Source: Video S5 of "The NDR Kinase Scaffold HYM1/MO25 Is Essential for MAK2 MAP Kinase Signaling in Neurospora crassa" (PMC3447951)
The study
The authors work with the filamentous fungus Neurospora crassa. They study the protein HYM1/MO25 and its relation to two kinase pathways, the COT1 NDR kinase complex and the MAP kinase module NRC1, MEK2 and MAK2, using binding tests, mutants and live imaging of tagged proteins.

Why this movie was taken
It is one of a set showing where individual tagged proteins are in vegetative hyphae while a septum (cross-wall) forms. This one shows NRC1, the most upstream kinase (MAPKKK) of the module, fused to GFP; no deletion background or treatment is mentioned in the caption. Which promoter was used (native or ccg-1) is not stated for this movie. Three panels, left to right: GFP channel (green, NRC1-GFP); FM4-64 channel (red, dye staining the plasma membrane and septa); merge. The printed clock runs from 00:00:00 to 00:09:30 over 20 frames, about 30 s per frame if read as h:min:s; the caption says images were captured every 15 s. Scale bar 10 µm.

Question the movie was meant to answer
Where is NRC1-GFP in the hypha, and does its distribution change, relative to the FM4-64 signal, over the course of septum formation?

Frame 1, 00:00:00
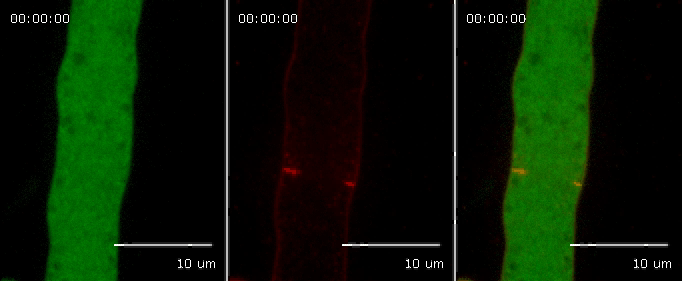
The hypha has already begun to build a cross-wall. FM4-64 marks the plasma membrane along both flanks and two short, brighter ingrowths facing each other across the cell, each reaching about 1 µm or slightly more into a hypha roughly 7 µm wide. In optical section these are most likely the two cut edges of one ring, with a wide cytoplasmic channel still open between them. In Neurospora and other filamentous fungi, a cortical actomyosin ring constricts while vesicles deliver membrane and wall-making enzymes behind it. It normally stops short of closure, leaving a pore through which cytoplasm and organelles pass between compartments.

NRC1 is the MAPKKK that activates MEK2, which in turn activates MAK2; the study asks how this module relates to HYM1 and the COT1 pathway. If NRC1 acted in bulk at the division site, its GFP fusion might gather on the ingrowing membrane. Here NRC1-GFP instead fills the cytoplasm almost evenly, with no band matching the ingrowths, so their mixed signal in the merge needs only dye over a diffuse pool. The round, dimmer patches are organelles that partly exclude the protein, probably nuclei or vacuoles. A small bound fraction could still be hidden by this bright pool.

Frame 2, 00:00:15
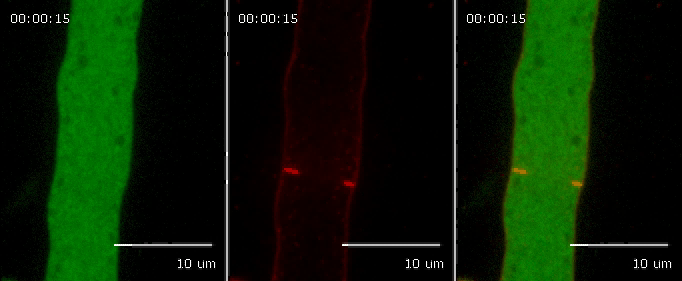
The division site holds almost steady over these 15 s. FM4-64 outlines both ingrowths a little more solidly, especially the shorter one, but their inner tips have not clearly advanced, so constriction of the ring is slow on this timescale and the wide channel between the two compartments stays open. The firmer outline could reflect membrane or dye being added at the ingrowths, but a single frame pair cannot separate that from noise.

NRC1-GFP remains a diffuse cytoplasmic pool on both sides and gathers at neither ingrowth. The dim organelles that exclude it do shift: several in the middle of the hypha fade from view, while others appear at or near their earlier positions along the flanks. If those are the same organelles, they are probably being shuffled locally and in and out of focus, because fast bulk streaming would have carried them all away together.

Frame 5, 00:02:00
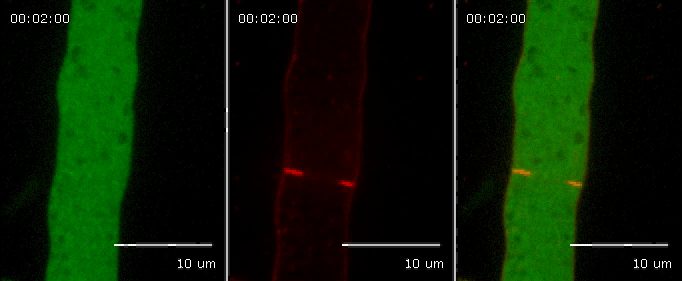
The ring is now visibly constricting. Both FM4-64-marked ingrowths have lengthened inward, each tip advancing roughly 0.4 µm in 105 s, so the open channel has narrowed from about 4.8 to 4.0 µm. Advance from both sides fits one closing annulus seen in section. The growth is gradual and the ingrowths remain continuous with the flank membrane, as expected if the actomyosin ring pulls the membrane in only as fast as vesicle delivery and wall synthesis can fill in behind it; neither is labelled here.

Most NRC1-GFP does not follow this growth, and its cytoplasmic pool stays even on both sides, which argues against bulk recruitment at this stage. There is a hint of a small bound fraction: a faint speck lies at the shorter ingrowth at 00:01:30, and by 00:02:00 the signal along both ingrowths is several percent above the nearby cytoplasm. This is hardly more than the noise, and it does not yet differ between the tips and the outer stretches, so some FM4-64 bleed-through would explain it too.

An organelle that excludes the protein keeps its place along the flank above the septum while others shift or change focus, again arguing against strong bulk streaming. A small FM4-64 spot in the cytoplasm is probably an endosome carrying internalised dye.

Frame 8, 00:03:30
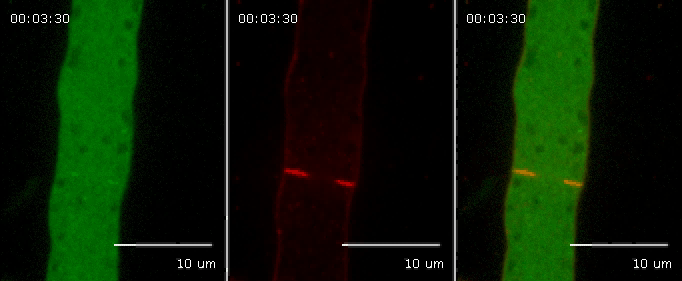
The ring keeps closing steadily. Both FM4-64-marked ingrowths lengthen by roughly another 0.5 µm in 90 s, narrowing the channel from about 4.0 to 3.0 µm. Both edges advance somewhat faster than before, and the ingrowths stay solid, so constriction and membrane and wall addition are probably still in step.

NRC1-GFP remains mainly cytoplasmic, but faint brighter specks now lie just behind the inner ends of the two ingrowths. They have been detectable at both edges since 00:02:30, and at 00:03:30 they stand about 20% above the nearby cytoplasm, roughly four times the noise. The open channel between them shows no excess. This qualifies my earlier reading: a small NRC1 fraction is probably associating with the leading edge, where the ring would be. FM4-64 bleed-through should outline the whole ingrowths, and the outer stretches show only about half as much signal as the edges. A similar speck on the flank lies away from the septum, so some specks have another origin.

The excluded organelles above the septum shift by about 1 µm in differing directions, fitting local movement rather than bulk flow.

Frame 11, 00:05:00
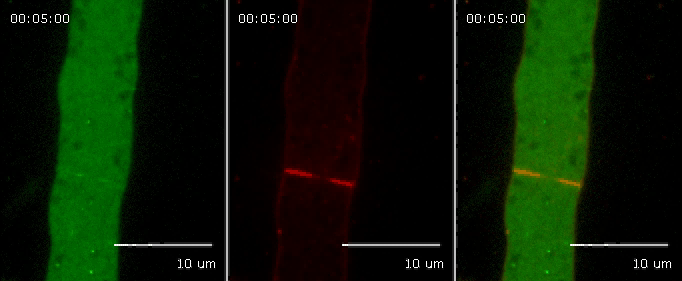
The ring keeps constricting at an unchanged pace. The two FM4-64-marked ingrowths each advance about 0.5 µm in 90 s, and the channel shrinks from about 3.0 to 2.0 µm. Faint dye now bridges the gap. It is probably out-of-focus membrane from the ring's upper and lower rims, which a smaller annulus brings closer to the focal plane, so it need not mean closure.

A small NRC1-GFP fraction travels with the closing edge. The bright specks persist at both ingrowths and shift inward, staying a few tenths of a micrometre behind each tip, while the cytoplasm in the open channel shows no excess. By 00:05:00 the edges stand clearly above the noise and the outer stretches, with the strongest dye, show little, so bleed-through cannot explain the pattern. The likely sites are the ring itself or the membrane newly laid down behind it. Most NRC1 stays cytoplasmic.

Small NRC1-GFP puncta appear in both compartments at 00:04:30 and 00:05:00, away from the septum. They could be vesicle-associated protein, aggregates or signalling complexes: MEK-2 and the module's scaffold HAM-5 also form cytoplasmic puncta in hyphae (PMC4238974). None is seen being delivered to the ring.

FM4-64 spots also appear near one flank just above the septum, probably endosomes, which could recycle membrane there.

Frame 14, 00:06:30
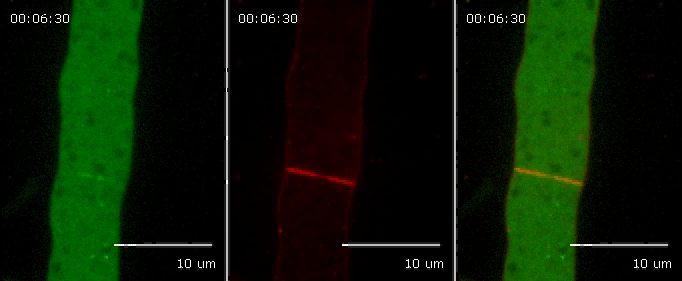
The ring has constricted almost completely. The two FM4-64-marked ingrowths advance about another 0.5 µm each and now form a nearly continuous cross-wall with a weak stretch a little under 1 µm long at the centre, where the dye is about 40% as bright as on either side. Constriction shows no obvious late stall. Blur from the membrane around the rim fills part of this gap, so the remaining opening cannot be measured exactly.

The compartments probably still communicate. An organelle that excludes NRC1 lies below the channel at 00:05:30, one sits in the narrow gap between the two edges at 00:06:00, and one sits about 1 µm above it at 00:06:30. If these are one organelle, it squeezed through into the upper compartment just before closure. With 30 s between images its identity cannot be followed, and it could also overlap the gap only in projection.

The NRC1-GFP signal at the septum now forms two short streaks flanking the central gap, about 1.2 µm apart, and the outer stretches, strongly marked by FM4-64, have almost none. It has moved inward with the closing edge, which supports a small NRC1 fraction at the ring or newest membrane. Most NRC1 stays cytoplasmic, still equally bright on both sides. The scattered cytoplasmic puncta are still present.

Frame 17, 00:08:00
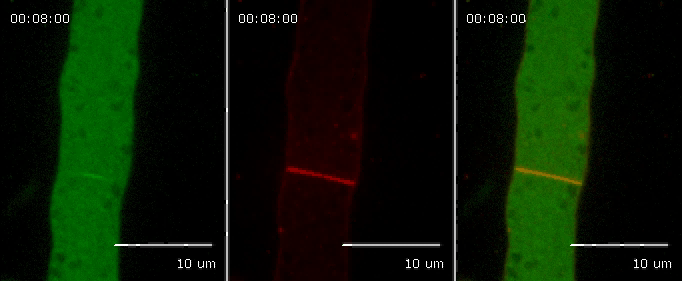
Constriction is in its last stage. The weak point at the centre of the cross-wall narrows to a small notch but does not disappear: FM4-64 there rises from about 40% to roughly half the brightness of the flanking septum by 00:07:00 and stays near that level to 00:08:00. The membrane has probably closed down to a small pore whose rim the optics blur over, as is normal in Neurospora, where cytoplasm and organelles pass through the septal pore (PMC4011870). The pore itself is not resolved.

The NRC1-GFP signal outlasts constriction. Its two streaks, still separate at 00:07:00, join by 00:07:30 into one thin line along roughly the central 3 µm of the septum, again without matching the strongly dyed outer stretches. Protein at the constricting ring need not end as a point: in Neurospora the formin ring covers about the innermost third of the septum at the end of septation before it disappears, and the anillin-like BUD-4 covers the inner half and stays (PMC4011870). NRC1's line is therefore compatible with ring-associated protein left behind as well as with the newest septal membrane. Most NRC1 remains cytoplasmic and similar on both sides, and the cytoplasmic puncta have become rare.

The excluded organelles rearrange locally, and none is seen crossing in these 90 s. The FM4-64 spots, probably endosomes, persist near the flank just above the septum.

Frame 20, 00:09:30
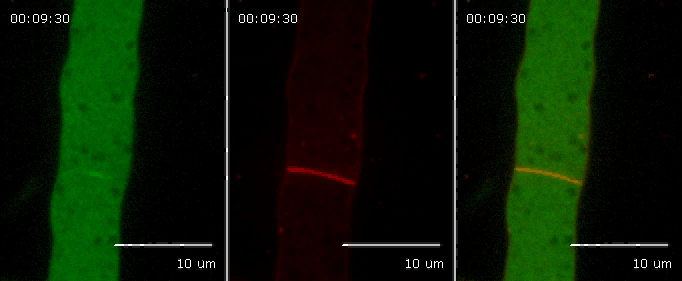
The new septum is maturing rather than growing. FM4-64 fills in at the centre, reaching about 70-80% of the flanking brightness from 00:08:30, while NRC1-GFP draws in: its line narrows from about 2.9 to 2.2 µm (full width at half height), and its brightest core from about 2 to just over 1 µm. The peak rises from roughly 30% to 40% above the cytoplasm at 00:09:00 and is about a third above it at the end. The total at the septum shows no clear trend, so NRC1 is probably concentrating inward rather than simply being lost from the outer part. This weakens my suggestion that NRC1 simply labels the newest membrane and favours a small fraction gathering around the central pore, which is unresolved. The mismatch with FM4-64 also makes bleed-through an unlikely source. Most NRC1 remains cytoplasmic and similar on both sides.

The septum, nearly straight at 00:08:00, bows progressively toward the upper compartment; its centre is displaced by about 0.1 µm at 00:08:30 and 0.25 µm at 00:09:30. A thin, still flexible wall is probably yielding to slightly higher pressure below; uneven wall deposition could do the same. Excluded organelles gather just above the septum in this plane, with none seen crossing in this interval, so continuity through the pore remains untested at this stage.

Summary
A Neurospora hypha divides its cytoplasm by closing a membrane ring inward, probably driven by an actomyosin ring while vesicles supply membrane and wall-making enzymes (none labelled here). At 00:00:00 FM4-64 already marked two short ingrowths, the cut edges of one ring. The channel narrowed from about 4.8 µm early on to 4.0 µm at 00:02:00, 3.0 µm at 00:03:30 and 2.0 µm at 00:05:00. It was nearly closed at 00:06:30, but a weak central point persisted to 00:08:00 and filled in only from 00:08:30. A small pore probably remains, as is usual in this fungus, but is unresolved. An organelle that excludes NRC1 sat in the closing gap at 00:06:00 and may have crossed it.

Most NRC1-GFP stayed cytoplasmic and similar on both sides. A faint fraction was detectable at the ingrowth edges from about 00:02:30, moved inward with them, flanked the central gap at 00:06:30 and joined into one line by 00:07:30. It then narrowed to about 2.2 µm, with a core just over 1 µm long, at the septum's centre. A little NRC1 therefore follows the closing edge and probably gathers around the pore as the septum matures. The septum bowed progressively from about 00:08:30.

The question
The movie largely answers this. NRC1-GFP is mainly cytoplasmic throughout, and a small fraction is redistributed to the septum. No clear enrichment can be separated from noise or bleed-through up to 00:02:00. From 00:02:30 specks lie just behind both closing edges, and by 00:05:00 the edges are clearly enriched while the outer septum, with the strongest FM4-64, is not, so bleed-through is unlikely. The signal then tracks the edge to the centre and stays there after apparent closure. The authors' captions describe the same course for COT1, HYM1, MEK2 and MAK2 (a constricting ring, then accumulation around the pore), and their MAK2 movie shows it with better contrast. This one hypha does not settle whether NRC1 is there before ingrowth begins, whether it sits at the ring, new membrane or pore rim, or whether it has a function there.

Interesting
1. The channel lost cross-sectional area at a roughly steady 3 µm² per minute until about 00:05:30, if it is circular. Supply of membrane or wall, rather than ring contraction, might set the pace. My confidence is low: a steady fall in diameter fits the interval after 00:02:00 almost as well, and the printed clock is uneven early on and conflicts with the caption interval. Faster imaging of many septa, with partial inhibition of chitin synthase or myosin, would test it.

2. NRC1 stayed and concentrated centrally after apparent closure, so it may act in pore maturation as well as constriction. In other work the formin ring disappears at this stage while the anillin-like BUD-4 persists on the inner septum (PMC4011870), and STE-50, the regulatory subunit of NRC-1, also accumulates at septa (PMC4239118). I am fairly confident of the enrichment, but not of its role. Co-imaging with BUD-4 and a pore-associated protein, photobleaching the bar, and examining pores in *nrc-1* mutants would help.

3. The finished septum bowed increasingly toward the upper compartment, perhaps from a pressure difference across a thin wall, which would imply restricted flow through the pore. My confidence is low because uneven wall deposition fits too. Osmotic shifts or puncturing one compartment should change the curvature if pressure is responsible, and photoactivated cytoplasmic GFP would test flow through the pore.

